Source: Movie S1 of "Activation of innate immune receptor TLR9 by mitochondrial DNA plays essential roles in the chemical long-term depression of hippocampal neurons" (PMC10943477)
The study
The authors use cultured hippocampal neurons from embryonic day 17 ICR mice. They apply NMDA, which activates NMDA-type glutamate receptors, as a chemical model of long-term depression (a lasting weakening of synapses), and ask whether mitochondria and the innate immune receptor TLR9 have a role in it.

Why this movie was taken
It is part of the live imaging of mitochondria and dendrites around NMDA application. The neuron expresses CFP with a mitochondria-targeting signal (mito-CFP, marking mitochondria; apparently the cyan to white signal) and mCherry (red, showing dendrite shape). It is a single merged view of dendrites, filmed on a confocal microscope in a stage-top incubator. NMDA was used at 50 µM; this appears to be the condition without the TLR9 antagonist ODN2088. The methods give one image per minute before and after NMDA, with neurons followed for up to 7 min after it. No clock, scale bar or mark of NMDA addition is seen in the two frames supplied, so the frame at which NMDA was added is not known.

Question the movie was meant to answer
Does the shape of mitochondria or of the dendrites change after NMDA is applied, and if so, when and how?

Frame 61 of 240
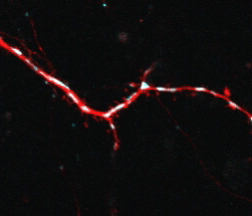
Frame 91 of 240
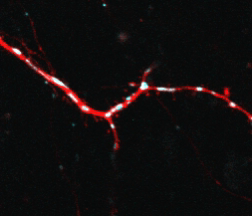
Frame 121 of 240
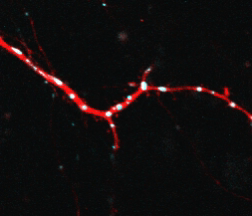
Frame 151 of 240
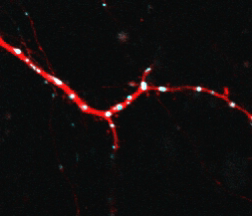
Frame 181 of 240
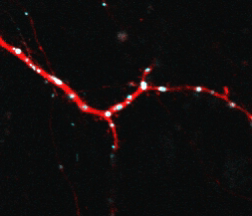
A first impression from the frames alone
A thin tubule becomes a short chain of closely spaced beads in place, while thicker neighbouring rods collapse whole. Frames show a thin, nearly continuous mito-CFP thread at frame 91 that is beaded by 121 and a chain of about three beads plus one separate bead by 151, with the beads staying along the original line. Thicker rods at the bend in the same dendrite draw into single bodies instead. From established knowledge, tension- or osmotically driven pearling makes thin tubes bead before, or without, scission. Inference: starting tubule diameter may select between two outcomes of the same stimulus, so counting this chain as Drp1 fission could misclassify it. The string just beyond the fork is an exception, because it came from a thicker run.

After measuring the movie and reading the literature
Thin mitochondrial stretch ends as small beads
In one nerve cell given NMDA, a slim stretch of mitochondrial signal ended as four small beads, but it was already in uneven pieces beforehand, and across 13 stretches in the same cell starting thickness did not predict how many bodies formed.

NMDA turns the elongated mitochondria of this dendrite into short round bodies. The first reader picked one slim, dim stretch that ends as a chain, and proposed that starting diameter decides whether a tubule beads or collapses whole. This can be tested only in one neuron, in eight images about a minute apart, each repeated thirty times. Continuity, Drp1, osmotic and unstimulated controls are missing.

What is seen: the stretch ends as four bodies, one separate and about three close together. It is modestly slimmer (2.67 px) than its neighbours (3.18-3.54 px). The two rods at the bend each become one body.

The starting state is less clear. At the first image the stretch has one deep dip. By frame 61 it has three pieces, with a dip to 27% of the lower neighbouring peak; at frame 91 the dip has filled to 54%, which is why it looks nearly continuous; at frame 121 it is 29%. The third piece later draws in its tail like the larger rods, and a new gap opens between the first and second beads.

Diameter does not sort outcomes in this cell. Across 13 segments, width at frame 61 has no relation to final body number (rho 0.03, p = 0.91). Three segments end as several bodies: the thread and two thick ones. Three other thin segments each end as one body, but they are short and so a weak test. The number of intensity peaks already present predicts the final number better (rho 0.80; 11 of 13 equal at frame 91, but 8 of 13 at frame 61), as does length to a lesser degree (rho 0.56). These segments share one cell and I set their limits, so this is a guide, not proof. I had first cited a long right-branch rod as equally thin; recentred measurement shows it is not, and I withdraw that.

The preferred reading, at about even odds, is that an already uneven stretch rounded up piece by piece. Beading of one continuous tubule remains a serious rival. A passing dimming and narrowing of the mCherry signal at this spot suggests focus or calibre also changed. Mechanism is untested.

The source paper reports and plots the rounding, dates it to 3-5 min and shows reversal, without discussing chains; the image of Fig. S4, the same neuron, could not be opened. NMDA-induced fragmentation that survives Drp1 knockdown is already published, as is calcium-linked pearling. The warning not to call every bead Drp1 fission is sound but not new. Faster z-stacks with photoactivated matrix label would decide continuity.

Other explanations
1. Beading or fragmentation of one continuous tubule (pearling or scission), whatever its diameter: about 30%. For: one deep dip at T1, filling at T4, bead spacings 6, 3, 7 px; calcium-linked pearling is in print. Against: deep gap already at T3, uneven spacing, one image per minute, no reversal in the movie.
2. Starting diameter selects the outcome (the proposal): about 8%. For: the thread is the thinnest of the four segments over 20 px at T3 and gives most bodies (4); both rods at the bend collapse whole. Without the thread, width against final number is rho 0.39, p = 0.21, no trend towards thin. Against: over 13 segments width does not predict final number (T3 rho 0.03, p = 0.91; T4 rho 0.12, p = 0.69), 2 of 3 multi-body outcomes are from thick segments, and three thin segments (2.61, 2.81, 2.88 px) gave 1 body each, though these are only 6-7.5 px long and so a weak test. Length correlates better (rho 0.56, p = 0.047). The pearling review's heuristic favours larger radius.
3. Focus or dendrite calibre change making the thread look thin or broken: about 7% as the main cause. For: mCherry at 35 px goes 172 (5.0 px wide) at T1, 116 (2.5) at T2, 207 (5.0) at T6. Against: stable discrete beads at T6-T8.
4. Drp1 fission specifically: cannot be separated from rival 1; NMDA fragmentation persists after Drp1 knockdown elsewhere.
5. Phototoxic pearling: under 5%; described with red dyes in fibroblasts.

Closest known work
Nearest: PMC5776080 (opened): NMDA 30-100 µM fragments mitochondria in cultured rat cortical neurons; mdivi-1 blocks it, Drp1 knockdown does not. Same: NMDA-induced fragmentation, not simply Drp1. Differs: scored per cell at 30 min, no bead geometry or width in the passages read.
PMC13627768 (review passages opened): calcium-linked pearling within seconds, independent of the canonical fission machinery; warns static beads do not prove pearling. Differs: no such chain after NMDA in dendrites in the passages read. Its primary source was not found.
PMC11853634 (passages opened): phototoxic pearl necklaces, fibroblasts, red dyes.
PMC10943477 (source, opened): rounding, not the chain.
PMC2668765 (abstract seen in search only): NMDA-induced ER fission.
Left as new: only the minute-by-minute profile of one stretch; no new principle.

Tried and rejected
CORRECTION: I first used a long right-branch rod as an equally thin counterexample (width 2.5 px, peak 120). My path there lay about 4.5 px off the rod and cut its profile. Recentred, it is 3.13-3.20 px wide with peak 165-173: intermediate, not thin. It still becomes one body from 2 peaks, but does not refute the proposal and that claim is withdrawn. A check widths failed on that branch for the same reason. Brightness as predictor of final number: none (rho -0.02 at T3, 0.01 at T4). Splicing and drift: only held frames and sub-pixel drift. Green and blue profiles agree but are not independent. Summed intensity as matrix content: rejected because bright bodies near the display limit. Exact NMDA time: unsettled, eight images against seven panels.

